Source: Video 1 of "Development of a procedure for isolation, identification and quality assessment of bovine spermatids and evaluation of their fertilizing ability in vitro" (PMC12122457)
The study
The authors isolate spermatids (immature haploid male germ cells) from bull testis, check their identity and quality, and inject them into cow oocytes matured in vitro to test their fertilizing ability.

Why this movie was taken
It illustrates the micromanipulation procedure. The file has no caption; the text cites a single supplemental video of spermatid retrieval and oocyte injection. It is a single bright-field view in grey, unstained, with no fluorescent marker. Oocytes, stripped of cumulus cells, lie in Hepes-buffered TALP drops under oil on a Nikon Ti2 with a Narishige micromanipulator. The setup uses a holding needle (outer diameter 120 µm) and a thin injection needle (inner diameter 6.6-7.9 µm). Isolated spermatids measure about 7-12 µm. Oocytes are oriented with the polar body at 6 or 12 o'clock. Frame interval, playback speed and scale are not stated.

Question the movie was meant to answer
How are spermatids and oocytes handled during injection, and what visibly happens to the needle, the spermatid and the oocyte?

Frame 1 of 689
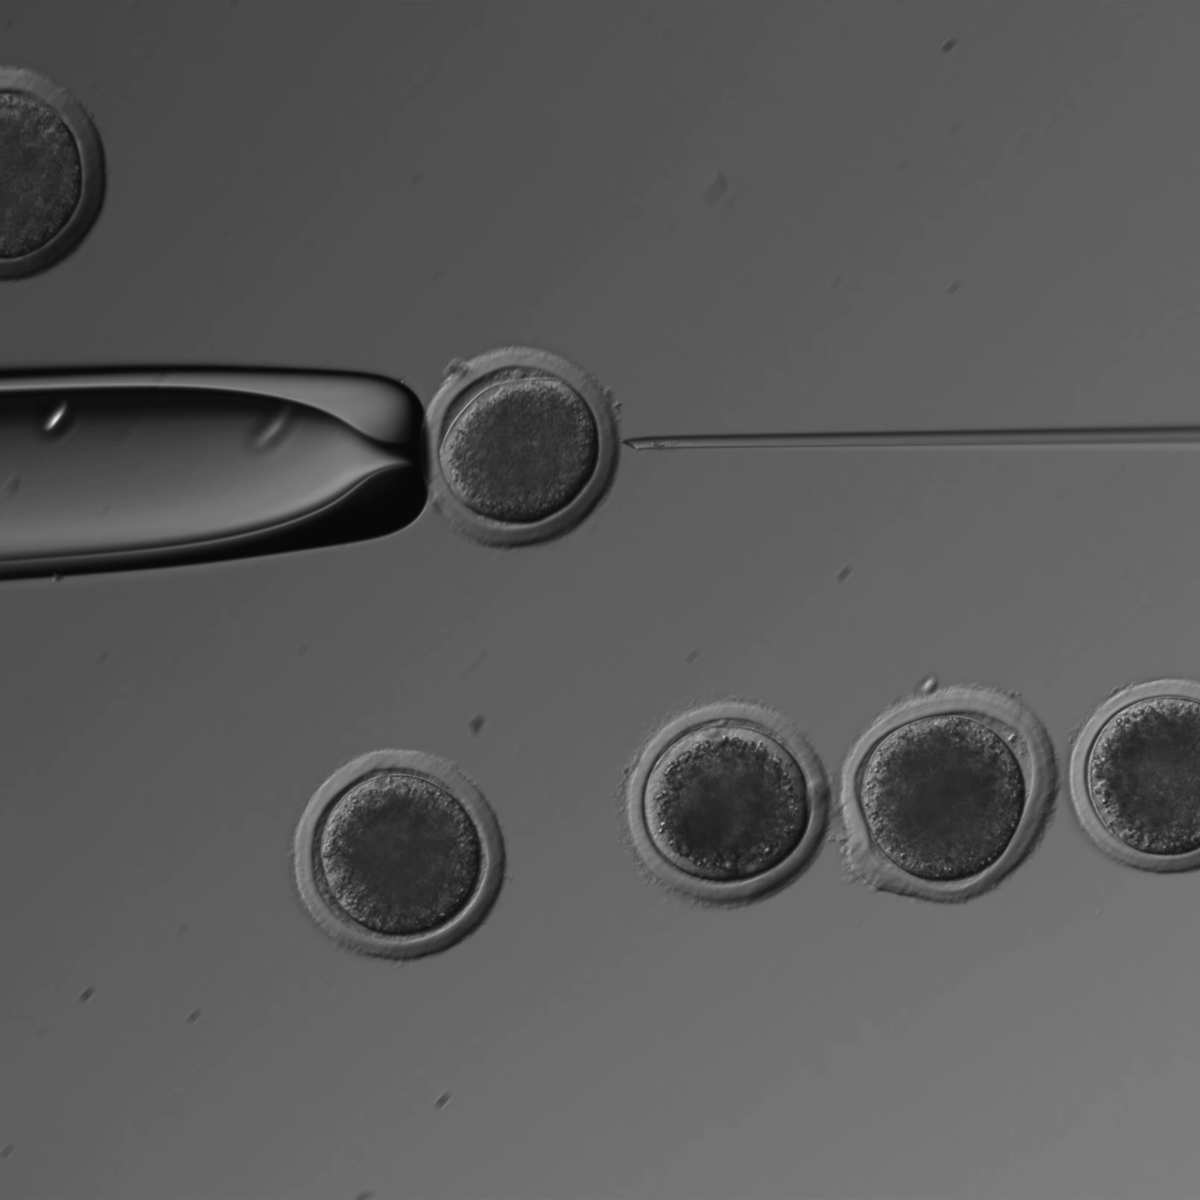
The system is a bovine egg matured in vitro and about to receive an immature male germ cell. Each oocyte is one large cell inside its zona pellucida, the glycoprotein coat seen as a thick pale shell, with a narrow perivitelline space beneath. The ooplasm is dark and granular, as expected of cattle oocytes, which are packed with lipid droplets. A mature oocyte normally waits at metaphase II until a sperm crosses the zona, fuses with the plasma membrane (oolemma) and delivers an activating factor, thought to be PLCζ, whose calcium oscillations restart meiosis. A spermatid is haploid but cannot swim or penetrate, and a round spermatid is reported not to activate the egg by itself (PMC10143324), so the needle must carry it past both barriers. The experiment probes whether its nucleus can then support fertilization.

At present one oocyte rests against the holding pipette, while the bevelled injection needle waits just outside the opposite side of its zona. The needle is already loaded: a small elongated body, with fainter material trailing behind it, lies in the shaft just behind the bevel. Its length is roughly a twelfth of the ooplasm's diameter, near 10 µm if the ooplasm is about 120 µm across, which fits a spermatid of 7-12 µm. It is most likely the cell to be injected, though without a stain I cannot exclude debris or a sperm head. The zona is round and undented and the oolemma smooth, so nothing has been breached. Granular material in the perivitelline space at 12 o'clock to the needle may be the polar body, which would keep the nearby spindle off the needle's path, but I cannot confirm it.

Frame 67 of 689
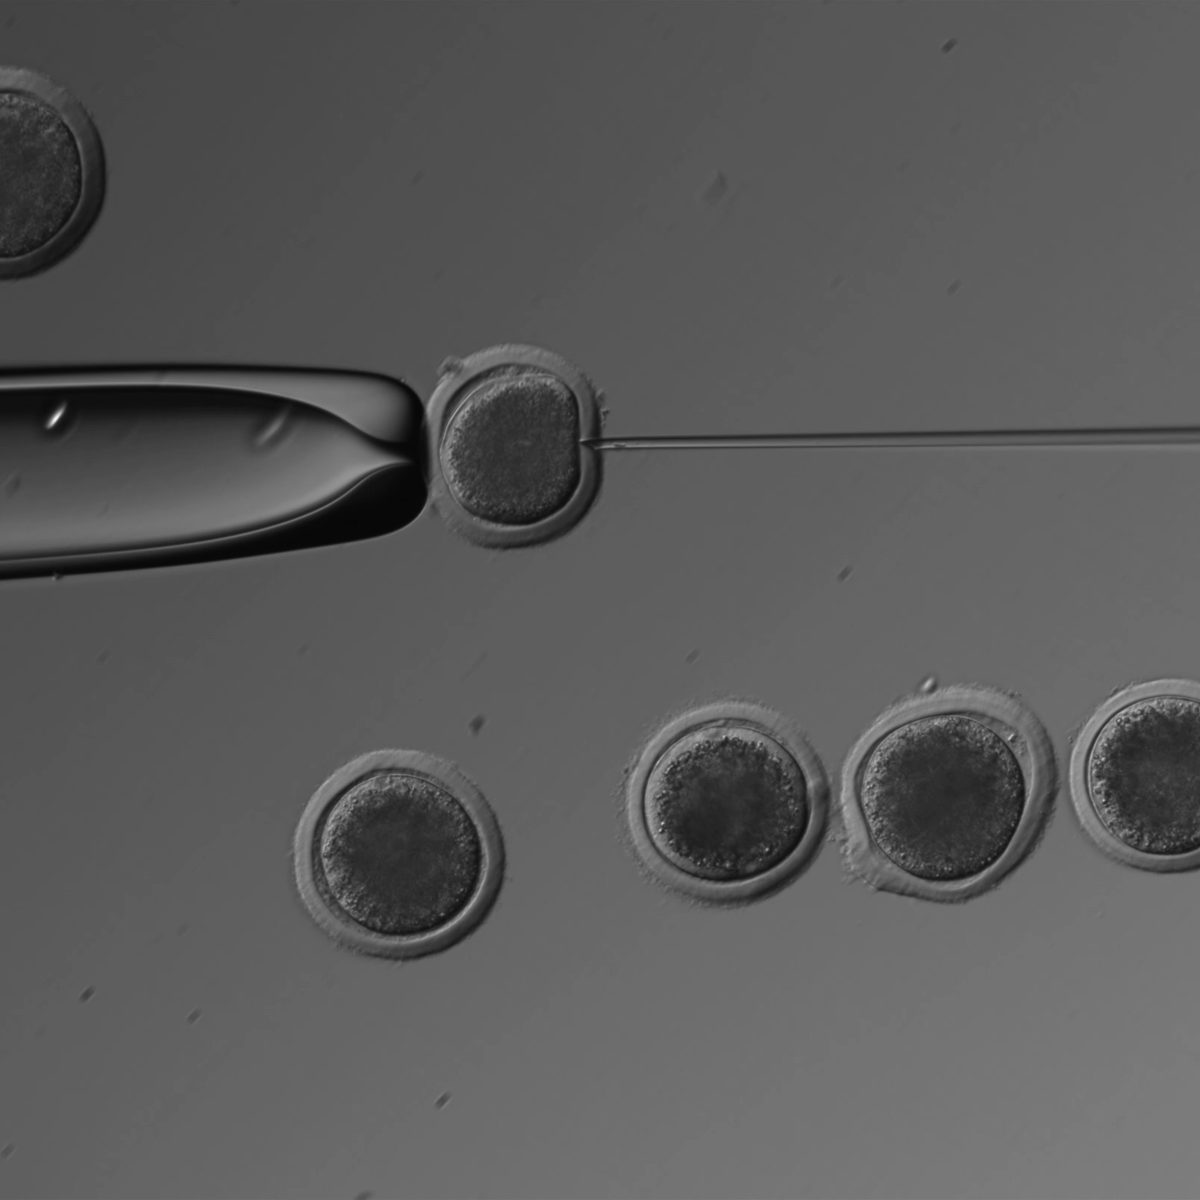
The zona pellucida is now taking the load, and the egg beneath it deforms. The oocyte stayed unchanged until about frame 45. The needle then made contact, and by frame 67 it has pushed the near side of the zona inward, flattening a broad arc instead of making only a pinpoint dent. This fits a tough, elastic glycoprotein mesh that spreads force before it yields. The tip lies inside the pale shell, close to its inner face, so it has probably cut through much of the zona.

The ooplasm flattens on that side, with a small notch at the tip, and bulges slightly toward the polar-body side, as expected of a soft cell of nearly constant volume. The oolemma appears indented, not broken: the tip is not deep in the cytoplasm and no granules escape. In other mammalian eggs this membrane stretches far before rupturing. The small body loaded in the needle, probably the spermatid, stays in place just behind the bevel and is still outside the coat, so nothing has been delivered.

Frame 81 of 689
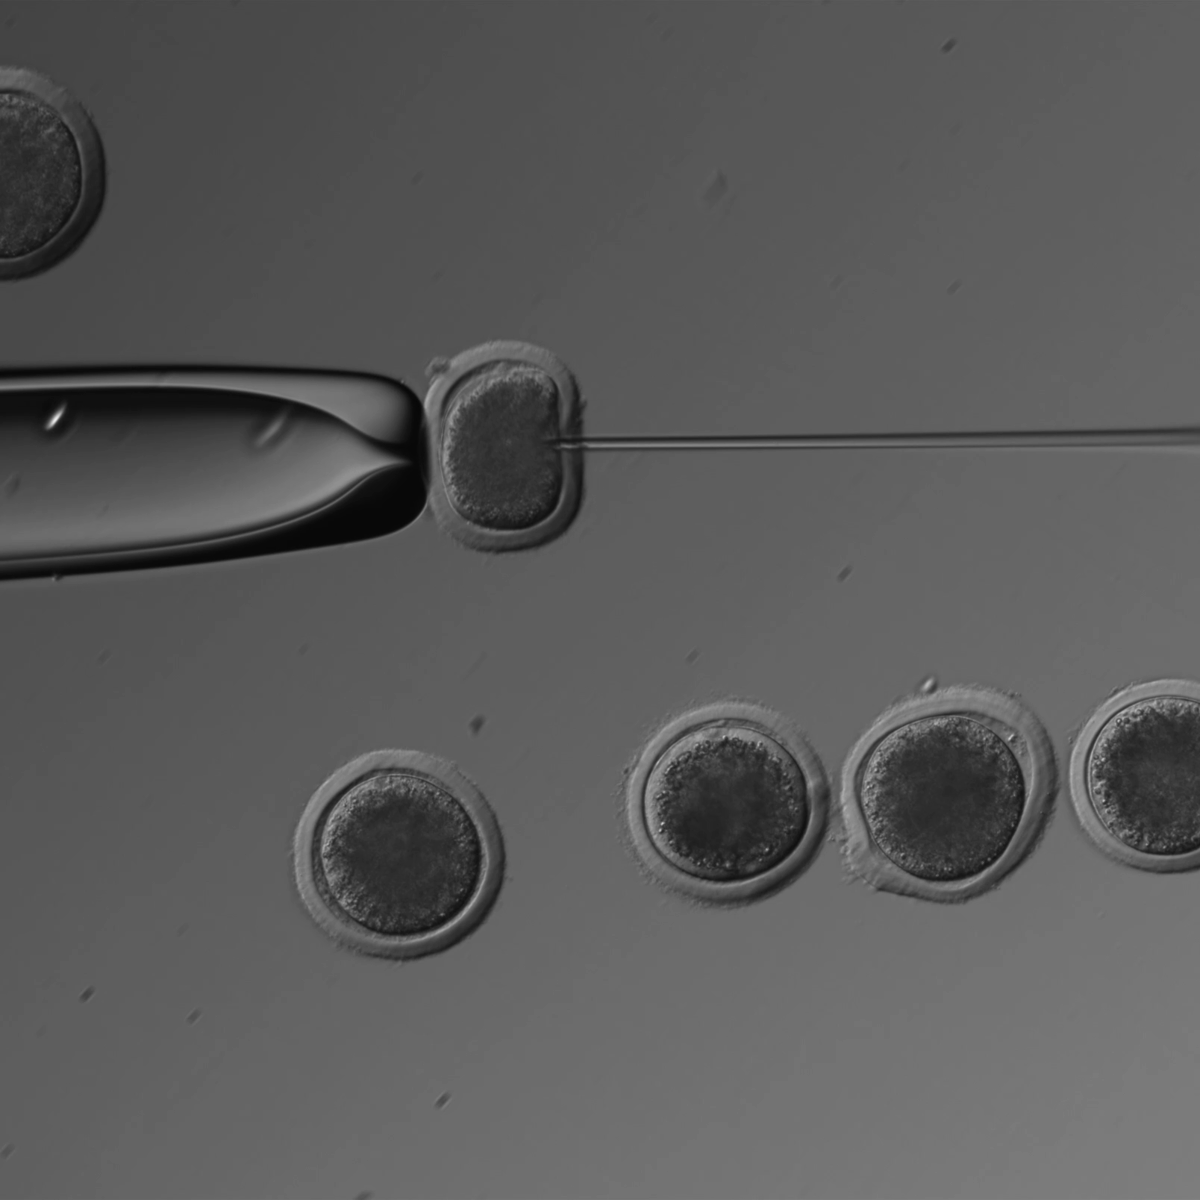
The oocyte is now squeezed between needle and holding pipette, and the needle is working through its coat. The tip has advanced about twice as far as the near zona wall since frame 67, so roughly half of its travel has bent the coat and half has cut it. The tip passes the zona's inner face by about frame 73, and by frame 81 the heel of the bevel is also just reaching the inside. The ooplasm has shortened along the needle axis by roughly an eighth and grown taller across it, as expected if a nearly incompressible cytoplasm is displaced sideways. The zona still grips the shaft and stays pressed inward, so it keeps the egg compressed even though the tip is through.

The tip sits in a deepening notch in the ooplasm, so it is probably pushing the oolemma into a pocket. An intact, stretched membrane is the likelier reading, since no granules escape and none appear in the needle. The loaded body, probably the spermatid, is being carried into the zona within the shaft. I see no leakage or delivery.

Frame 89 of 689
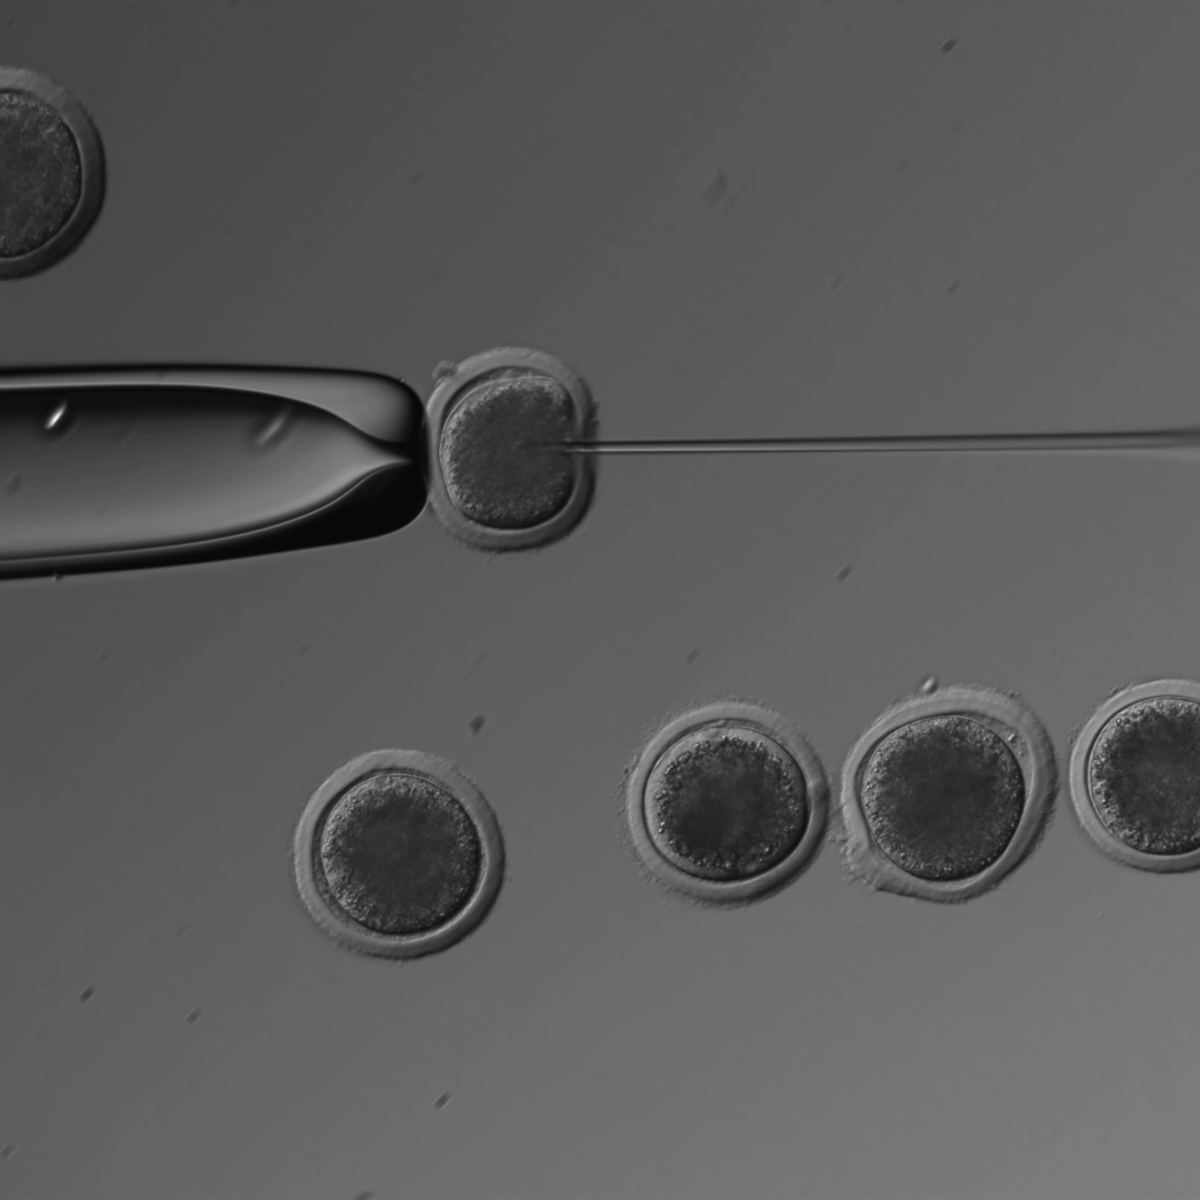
The zona pellucida now lets go of the needle. The bevel had already passed through the coat by about frame 83, yet the dented wall stayed pressed inward, held probably by its grip on the shaft, while the needle paused. Between about frames 86 and 91 the wall springs back outward along the shaft as the tip moves further in. Opposite motion of coat and needle is what an elastic shell does once it slips free of a shaft that has pierced it.

The ooplasm, freed from that squeeze, has recovered much of its length along the needle axis and lost height across it, although the needle side is still a little flat. That quick rebound suggests that most of the earlier strain was elastic and imposed by the coat.

The tip now lies roughly a third of the way across the ooplasm. The oolemma may have ruptured or may still line a deep, narrow pocket around the needle; zona recoil alone explains the relaxation, so it cannot settle this. The loaded body has been carried past the coat and is now hidden by the dark cytoplasm. I see no leakage.

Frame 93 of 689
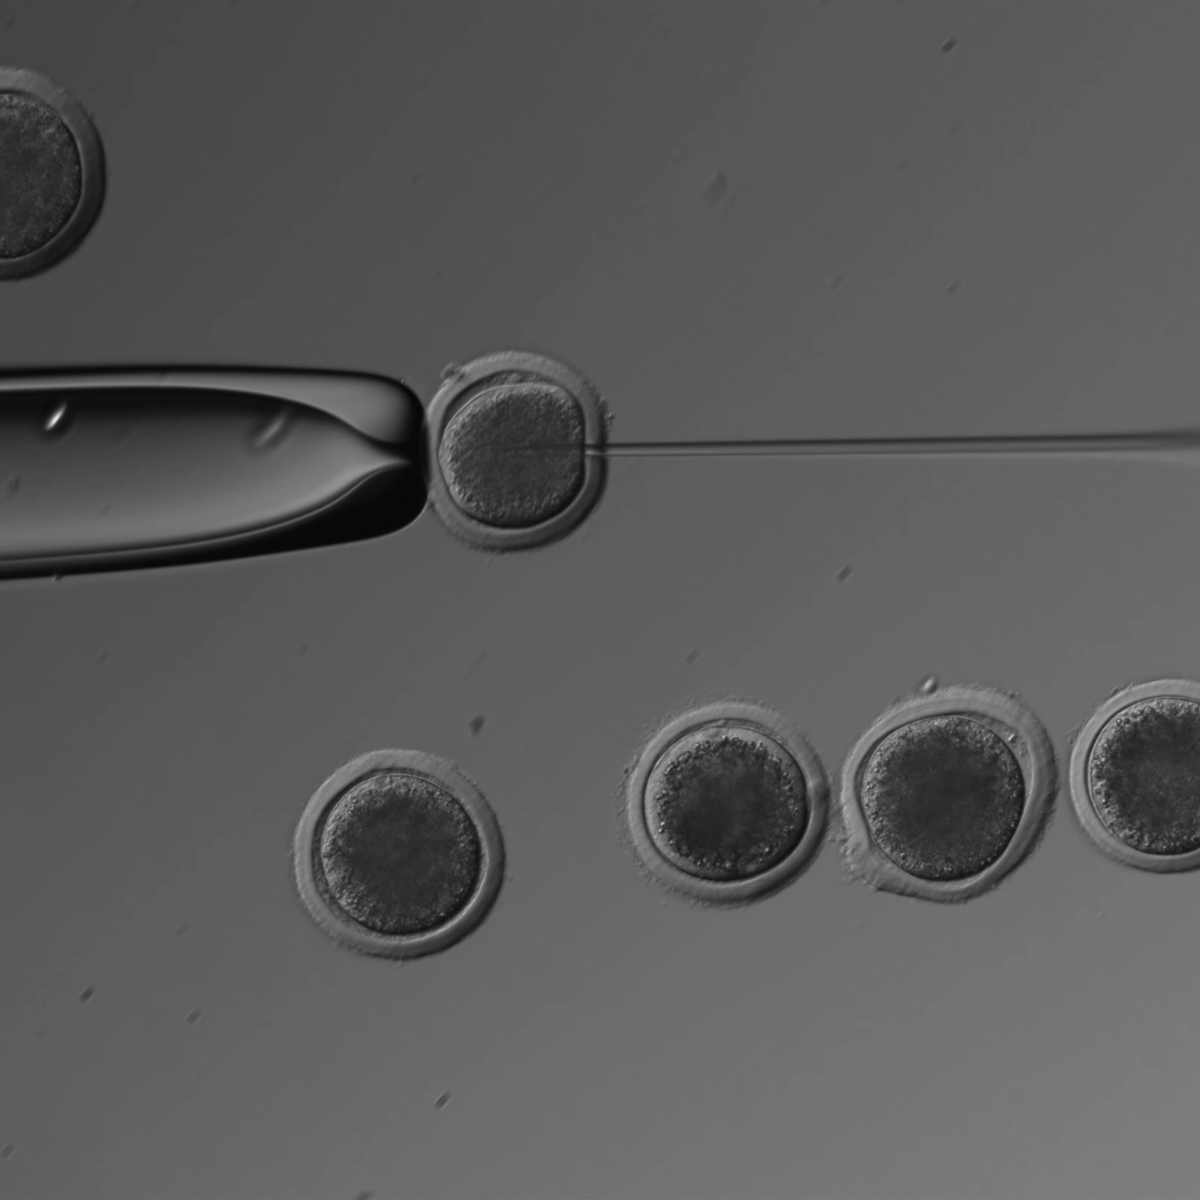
The oocyte keeps recovering its shape around the needle, so the elastic strain stored in coat and cytoplasm is still draining away. The near zona wall slides further outward along the shaft and the coat is almost round again. The ooplasm lengthens by about a tenth along the needle axis and loses a little height, so the perivitelline space widens on the presumed polar-body side. Its needle-facing edge remains rather flat.

The needle meanwhile goes slightly deeper, and its faint outline now reaches about mid-ooplasm. The funnel-shaped dent at the entry point has mostly closed, leaving a nearly straight oolemma edge across the shaft. That would fit a membrane that has broken and sprung back, but a narrow, intact pocket wrapped around the needle could look the same, and I cannot separate them here. Operators often aspirate some cytoplasm to force rupture (PMC12401136); I see no sign of that yet. No leakage is visible, and the loaded body, now inside the part of the shaft covered by ooplasm, cannot be seen.

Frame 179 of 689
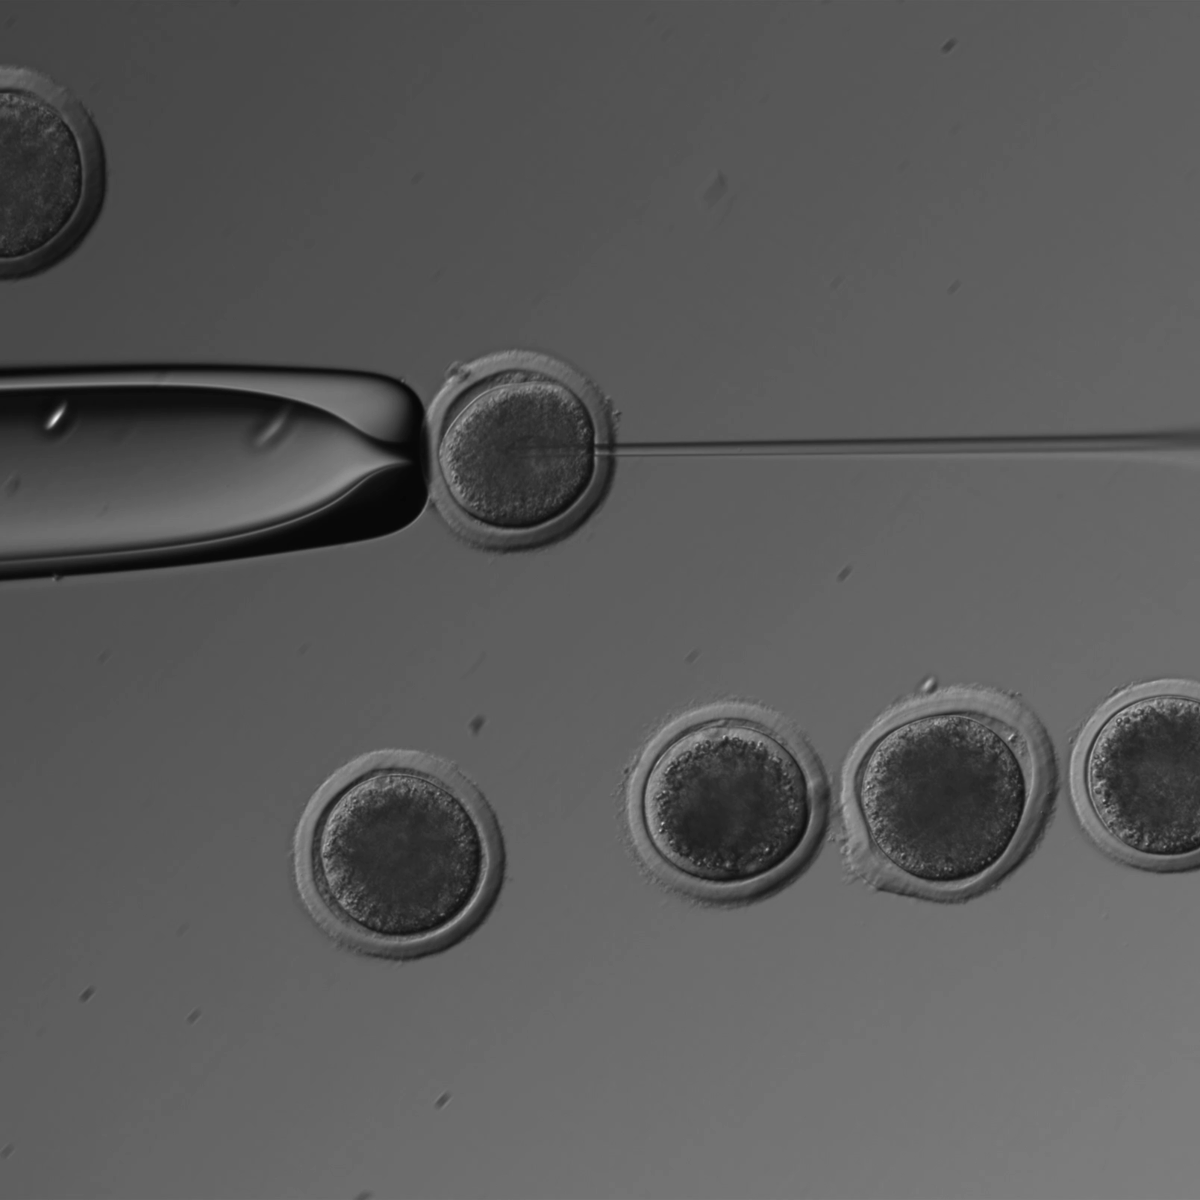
The operator now breaks into the ooplasm by suction and then injects. The egg first finishes its elastic recovery by about frame 107, with the needle tip near mid-ooplasm. From about frame 118 the column inside the needle moves away from the egg, and at frames 133-137 the small body loaded earlier emerges from beneath the ooplasm edge and travels back along the visible shaft. A short clear gap and then a plug of coarse granules follow it. The granules look like ooplasm, so cytoplasm has been drawn into the needle, over a length of about four fifths of the ooplasm's diameter. That is only about half a percent of the egg's volume, assuming an ooplasm near 120 µm and the stated bore. Aspirating cytoplasm this way is the standard means of rupturing the oolemma in conventional injection (PMC12401136).

The flow stops at about frame 153 and reverses by 157. Granules and body run back into the egg by about frame 165, and at 169-177 a swirl spreads from the tip, pushing granular cytoplasm aside and leaving a paler patch beside the shaft. Medium mixing with ooplasm in this way is strong evidence that the oolemma has broken, although no membrane label shows it. The body, most likely the spermatid, was therefore probably expelled at the tip in this pulse, but the dark cytoplasm hides the moment of release. The egg outline barely changes and nothing leaks around the shaft.

